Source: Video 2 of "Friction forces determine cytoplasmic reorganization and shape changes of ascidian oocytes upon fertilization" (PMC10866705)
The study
The authors film dechorionated oocytes of the ascidian Phallusia mammillata, held in transparent microwells at 16 °C, before and after sperm is added, and test what the cytoskeleton and other parts of the cell do in the oocyte's shape and internal organization.

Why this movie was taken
It compares a control with three perturbations, one example oocyte each. Brightfield, no fluorescent marker. Labels in the frames: top left DMSO (0.1%, control); top right CaMypt (overexpressed constitutively active myosin phosphatase, to block myosin II); bottom left LatB (Latrunculin B, 1 µg/ml, to depolymerize actin); bottom right Nocodazole (0.6 µM, against microtubules). The published caption lists LatB and CaMypt in the opposite order; the labels are followed here. Drugs were given 10 min before fertilization. Frames are 16 s apart; the first is marked "Unfert." and the last 13:04 (apparently min:s after fertilization). Scale bar 30 µm. The orientation of the oocytes is not stated for this movie.

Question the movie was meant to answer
How does the shape of the oocyte change over time after fertilization in each condition, and do the conditions differ?

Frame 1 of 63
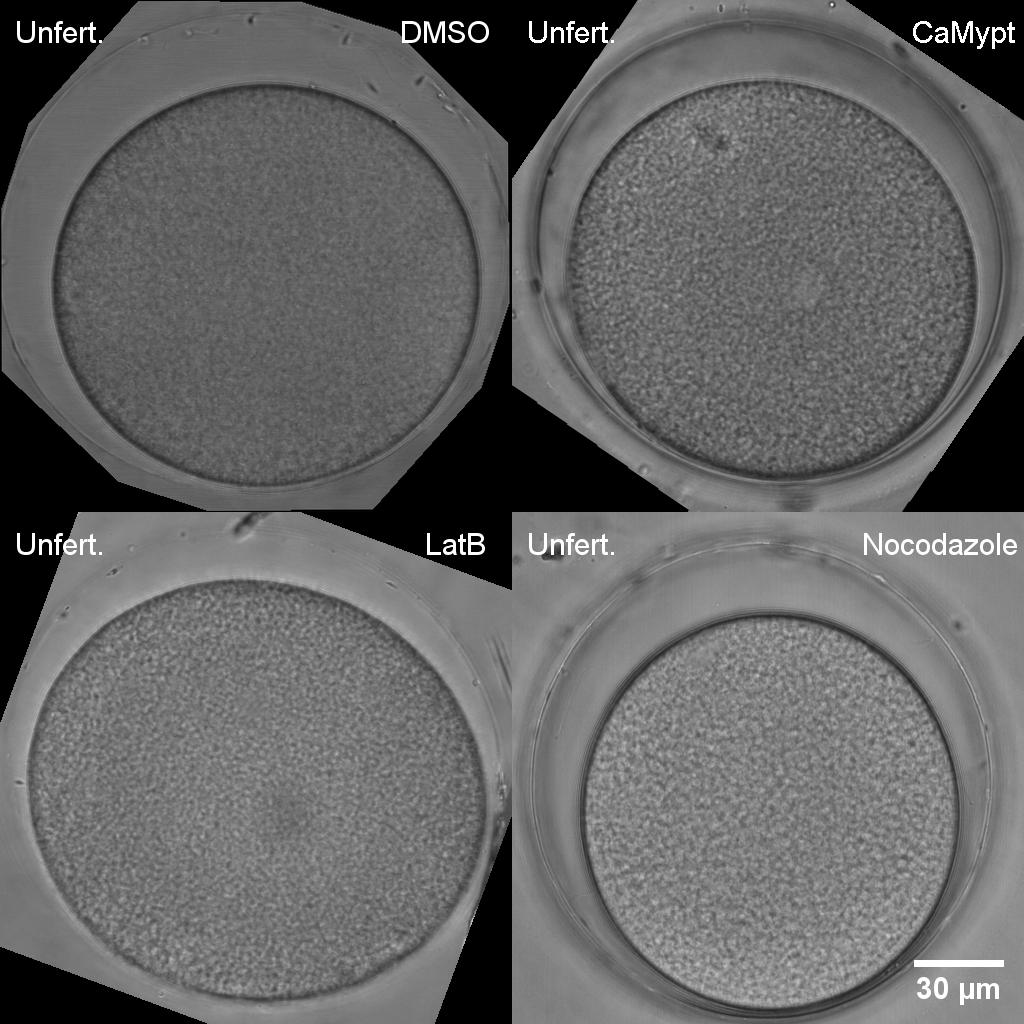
The unfertilized *Phallusia* oocyte is a large cell packed with yolk and enclosed by a thin actomyosin cortex. From other work, it waits in metaphase of meiosis I, with a small spindle at the animal pole and a mitochondria-rich layer, the myoplasm, beneath much of the remaining cortex. Sperm entry triggers calcium waves that restart meiosis and set off an actomyosin contraction, normally running from animal to vegetal. This contraction deforms the egg and gathers cortex and myoplasm into a vegetal contraction pole; polar body extrusion follows. The comparison asks which parts drive these shape changes: CaMypt should lower myosin II activity, LatB removes actin filaments, and nocodazole removes microtubules.

At this stage all four oocytes are at rest, with smooth outlines and no bulge, furrow or polar body. Yolk and other organelles give most of the cytoplasm an even grain, and the myoplasm cannot be told apart in brightfield. A small dark patch near the margin of the CaMypt oocyte is the one distinct internal mark; it could belong to the spindle region, but nothing here identifies it. The control, CaMypt and nocodazole cells are nearly round, about 6% longer than wide, so a resting shape needs neither full myosin activity nor microtubules. The LatB oocyte is broader and slightly oval, about 10%, perhaps because a cortex without actin holds less tension and lets the cell sag, although natural variation or the microwell could also explain it in one example.

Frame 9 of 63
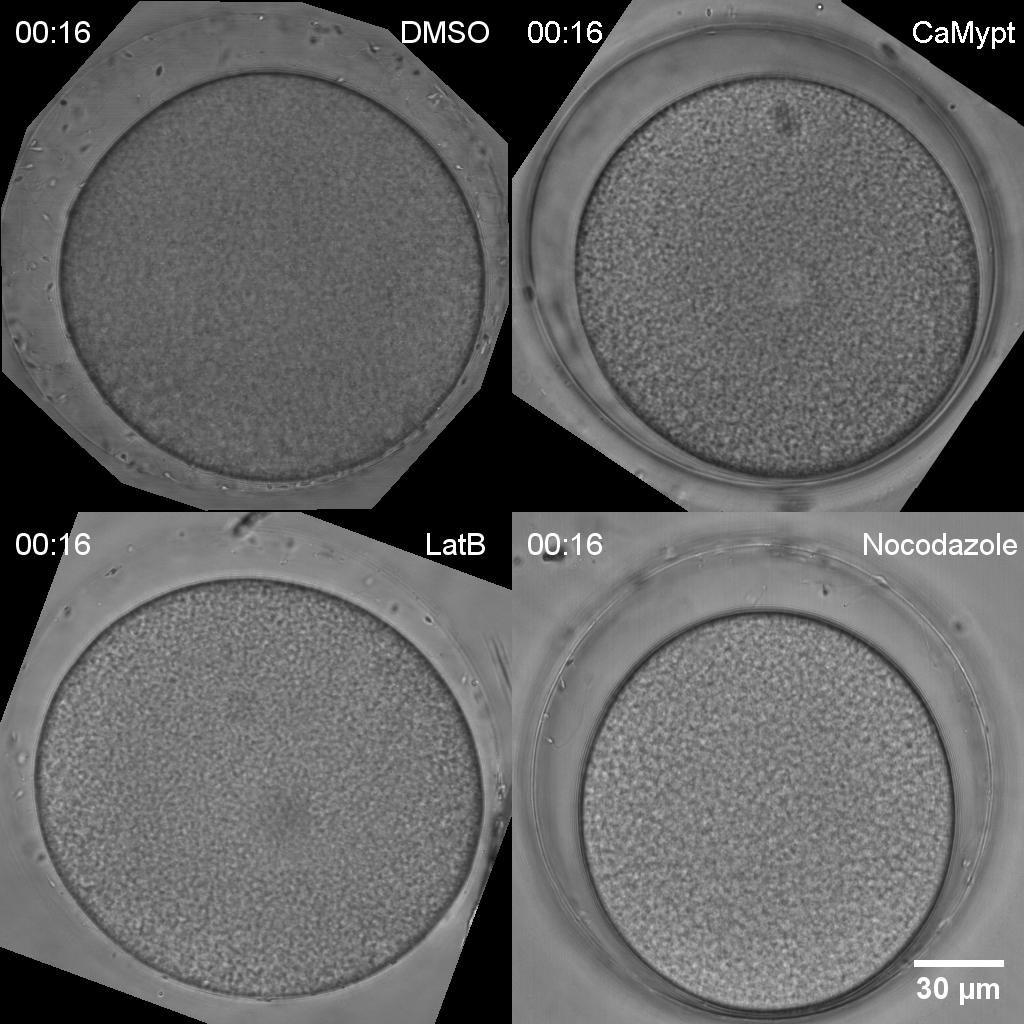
Sperm have reached the oocytes, and by the 00:16 mark all four are counted as fertilized, but none shows a clear contraction yet. Small, mostly elongated particles, probably sperm, build up around the control and then around the LatB oocyte, fewer near the other two. The control shifts about in its well, perhaps pushed by beating sperm, yet stays smooth and nearly round.

In the CaMypt oocyte a dark patch near the margin moves along it while the paler central area shifts slightly the other way. This suggests the cell turned, although local cytoplasmic flow is possible. The LatB oocyte becomes slightly less oval; with its actin filaments depolymerized, a small turn or change of focus is a likelier cause than contraction. The nocodazole oocyte is almost unchanged.

In other work, sperm entry triggers a calcium rise within seconds, before the cortex visibly deforms. Activation may therefore have begun here, but brightfield cannot show it.

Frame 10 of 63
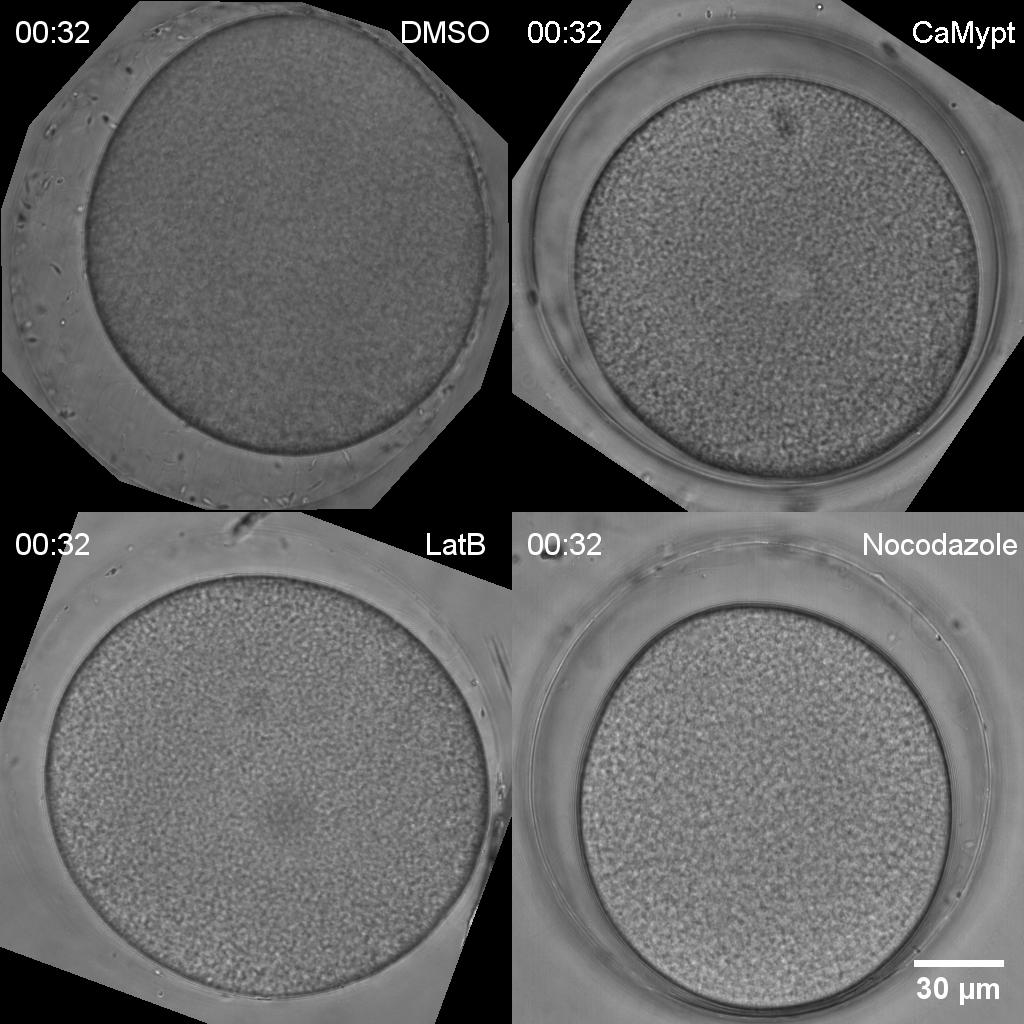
The control oocyte has begun to change shape, which is probably the start of the fertilization contraction. Within 16 s it goes from nearly round to an oval about 10% longer than wide, narrowing in one direction as it lengthens in the other. Its outline area hardly changes, so the cell is redistributing its contents rather than shrinking. Myosin II pulling on cortical actin after the calcium rise would squeeze the cytoplasm this way. The oocyte also moves across its well until it lies against one side, so contact with the wall could add to the deformation. No contraction pole is visible, so the animal–vegetal direction cannot be read.

The nocodazole oocyte lengthens a little too, from about 7% to 9%. The change is small, but it fits the same contraction starting without drug-sensitive microtubules. The CaMypt oocyte stays round and the LatB oocyte only drifts slightly. This early difference fits a need for actomyosin, but a delay in these single examples is equally possible.

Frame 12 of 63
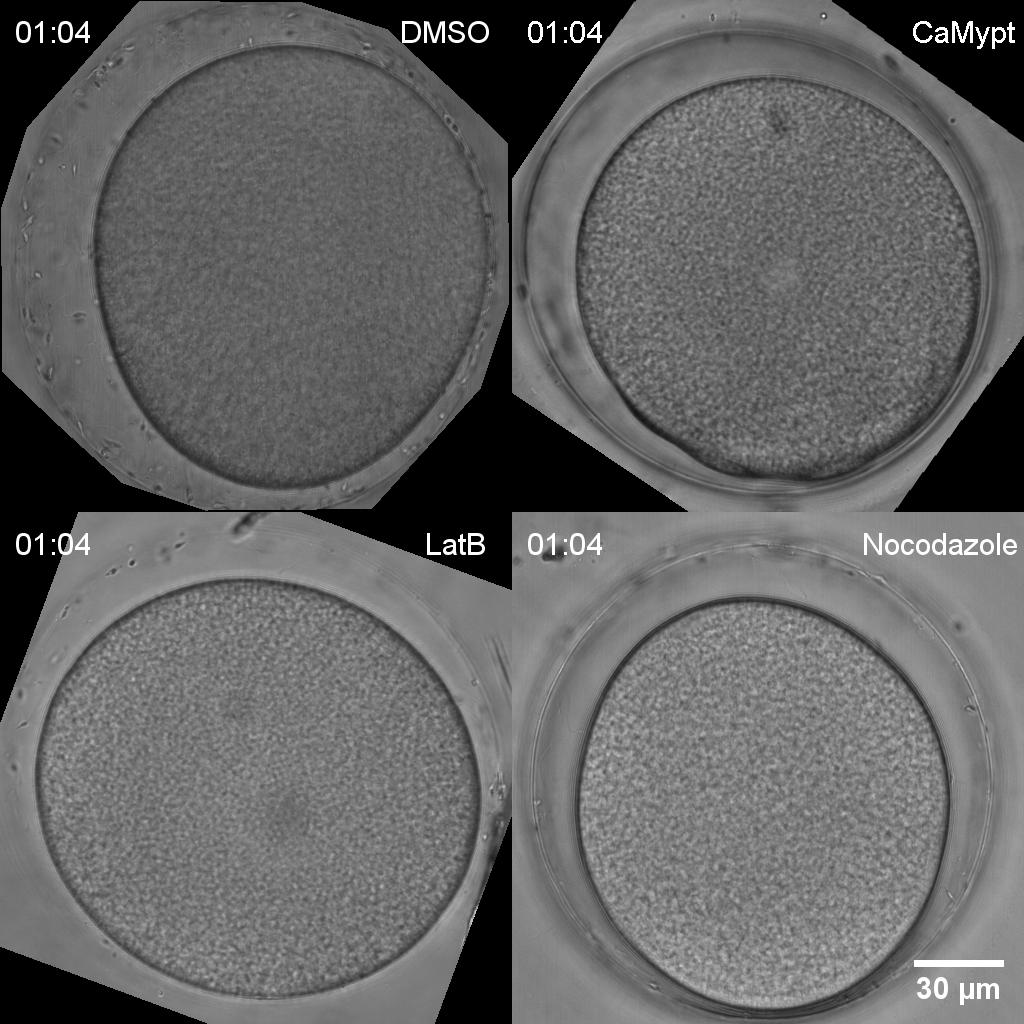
The fertilization contraction is becoming uneven around the control cortex: the oocyte, now about 12 to 13% longer than wide, flattens along one flank and tapers toward one end, turning from an oval into a blunt egg shape. This suggests stronger cortical tension around the narrower end, as expected if actomyosin contracts along one axis, though the well wall may also shape the cell.

The nocodazole oocyte keeps lengthening, from about 9% to 12%, with one shoulder flattening and one end narrowing. Its contraction thus starts at about the same time as the control's, so onset seems not to need nocodazole-sensitive microtubules.

The CaMypt oocyte stays mostly round, but its margin roughly opposite the dark patch flattens by 00:48 and is shallowly indented by 01:04. Its earlier roundness therefore partly reflected delay. Residual myosin activity could pull locally without reshaping the whole cell, although a locally weak cortex buckling is also possible.

The LatB oocyte drifts but keeps its smooth, broad outline, consistent with a need for actin filaments.

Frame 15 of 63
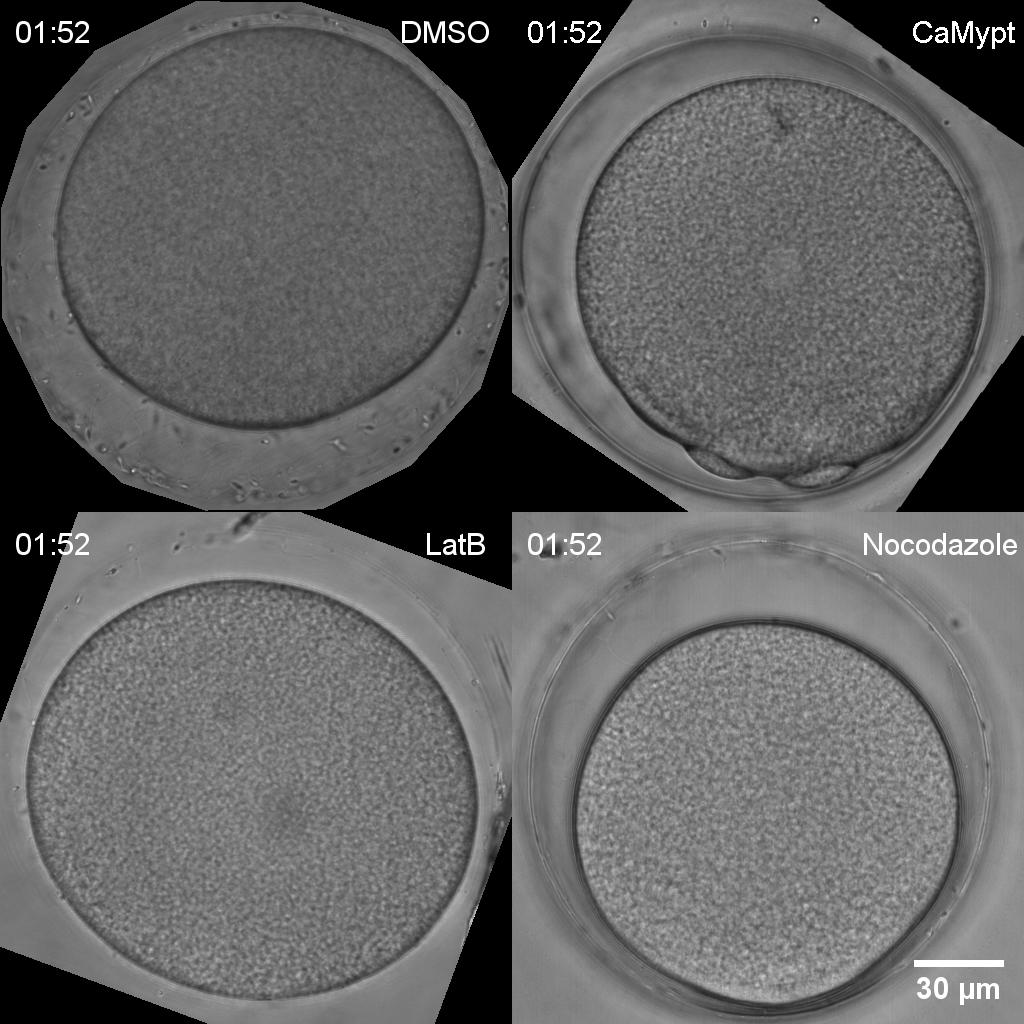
The first elongation is relaxing in the control and nocodazole oocytes, as expected if the contraction moves through the cortex rather than holding the whole cell. The control loses its taper and by 01:36 is slightly wider across its former long axis, with the flank beside the old narrow end flattened. Cortical tension may have shifted toward that end, but the cell also moves in its well and could have turned.

The nocodazole oocyte drops from about 12% elongation to 3% by 01:52. It does not simply round up: at the end resting against the well wall, both flanks straighten and leave a blunt tip between them. Its contraction is probably gathering at that end, an early step toward a contraction pole that seems not to need drug-sensitive microtubules, although the wall could help to shape it.

The CaMypt oocyte stays round overall, but its indentation develops into two shallow lobes separated by a cleft, one mostly free of yolk grain. These resemble blebs, where membrane lifts off the cortex, or surface folded by local contraction. Residual or patchy myosin activity could do either, so this cortex is not simply inert.

The LatB oocyte only drifts and keeps its smooth oval outline.

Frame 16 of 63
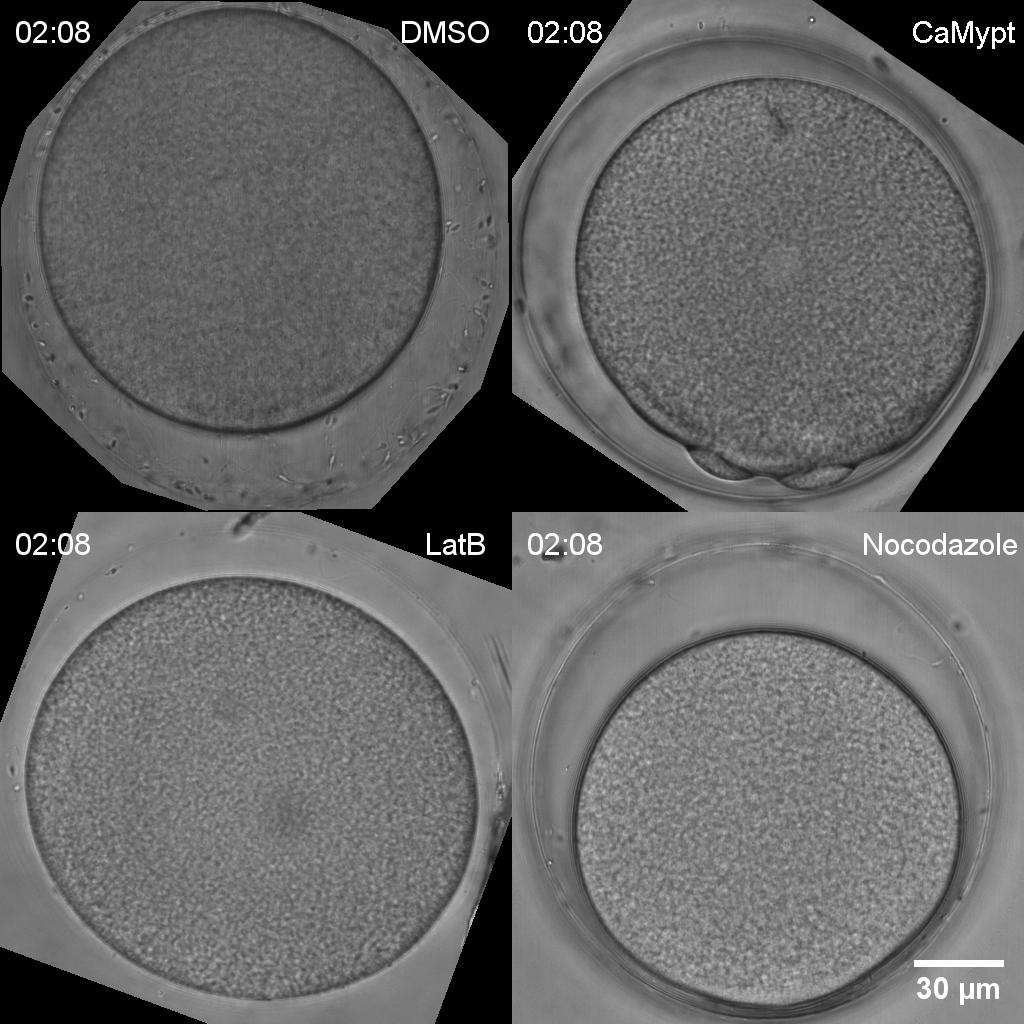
The control oocyte stays slightly elongated, but this interval gives no firm evidence of a new contraction. Its outline remains about 8% longer than wide with almost the same area, while the long axis swings by roughly a quarter turn. The open side of the well and the surrounding sperm appear to swing too, so the displayed image was probably rotated, perhaps to follow a turning cell. The direction of the control's long axis is therefore a poor guide to where cortical tension lies, although rotation could not have produced the lengthening itself.

The nocodazole oocyte flattens on the side facing open well space, becoming about 4% wider than tall, while the blunt tip at its wall-facing end becomes a little more pronounced. This fits a contraction still drawing together at that end, as expected for a forming contraction pole.

The CaMypt oocyte keeps both lobes and the cleft, so the deformation is not a quickly retracting bleb; weakened myosin activity could slow retraction. The LatB oocyte is essentially unchanged, still consistent with contraction requiring actin filaments.

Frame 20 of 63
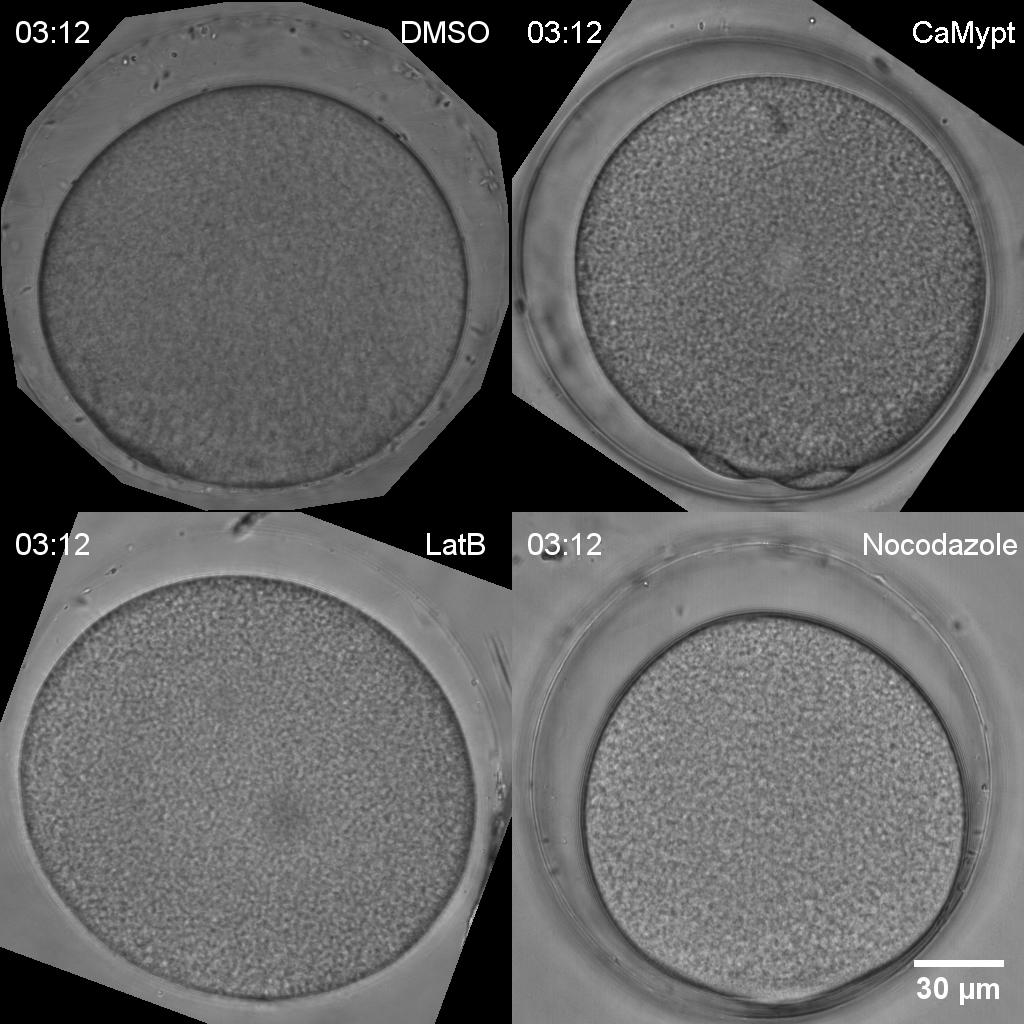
The nocodazole oocyte is forming a contraction pole at its wall-facing end. From 02:24 to 03:12 the flanks there straighten fully, turning slightly hollow, and leave a narrow tip over a pale sliver at the margin. Cortical actomyosin drawing together around the tip would produce this shape, so a pole can apparently start without drug-sensitive microtubules. The nearby wall hides part of the margin and may exaggerate it. The opposite end stays smoothly round, and the cell as a whole is only about 4% longer than wide.

The control oocyte keeps a mild elongation of about 6%, and its surface becomes less even. One flank is flatter by 03:12, with a thicker dark margin and streaky material beneath it. Cortex could be gathering there as contraction concentrates, which may be an early step toward a contraction pole, but contact with the well wall could also do this. The long axis swings again along with the sperm-lined space, so I still attribute that swing to rotation.

The CaMypt oocyte's lobes thin, the one nearer the crease most. These look like blebs retracting slowly, perhaps through residual myosin activity, rather than fixed folds.

The LatB oocyte is unchanged, again consistent with a need for actin filaments.

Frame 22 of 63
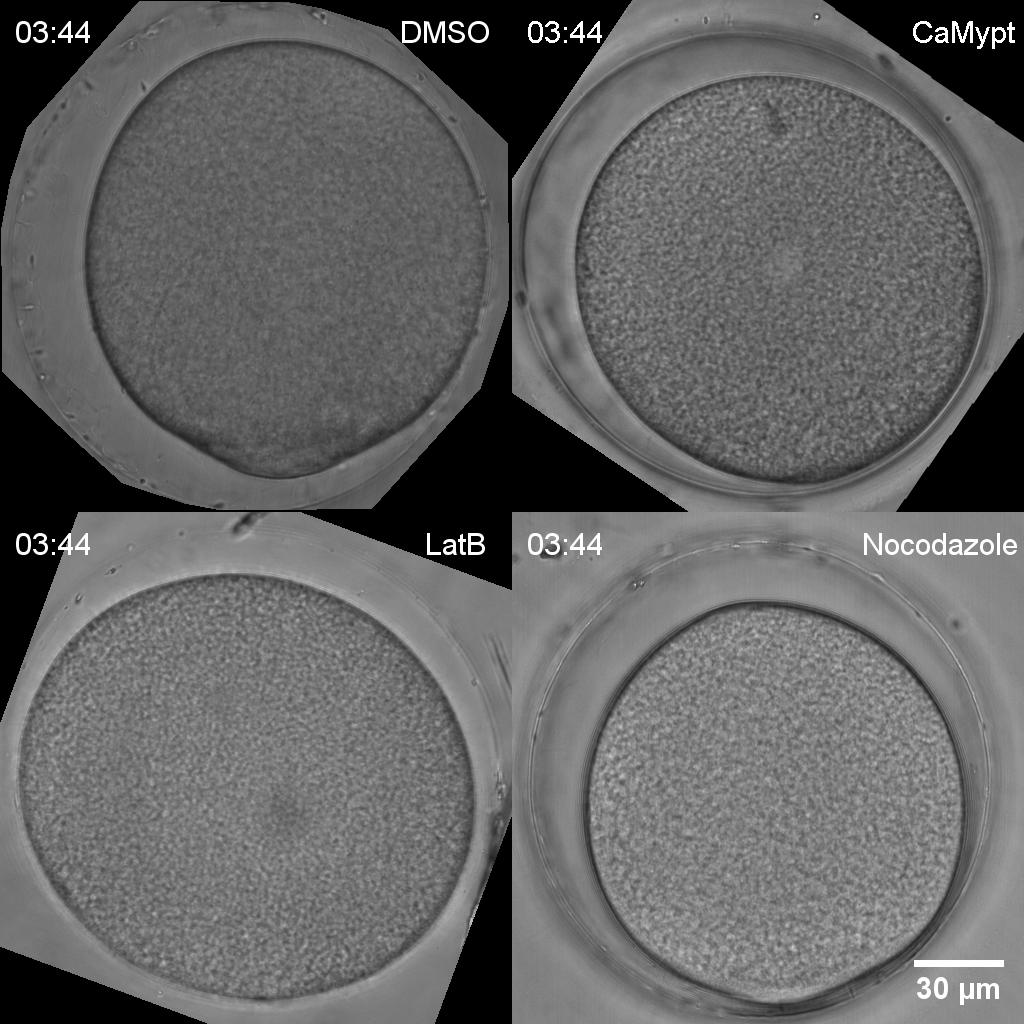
The control oocyte's contraction is now concentrating at one end, probably forming the vegetal contraction pole. Between 03:12 and 03:44 the flank with the thick dark margin straightens, the opposite flank follows, and a blunt bulge, visible from 03:28, protrudes between them. The bulge faces open fluid, so the wall is not moulding it. Actomyosin converging there probably squeezes the cytoplasm outward; the darker, streaky material inside could be gathering cortex and myoplasm, which brightfield cannot confirm.

The nocodazole oocyte keeps its narrow wall-facing tip between straight flanks, so its pole persists alongside the control's. It also lengthens from about 4% to 7%, and the opposite end, facing open space, narrows slightly for the first time. That end could be yielding as the pole pulls, or beginning an event of its own.

The CaMypt oocyte's lobes and cleft shrink to a trace at 03:28 and are gone by 03:44, while its dark patch barely moves, so retraction is likelier than the cell turning. This supports blebs over fixed folds. A flattened flank remains, but no bulge forms.

The LatB oocyte stays smooth and broad.

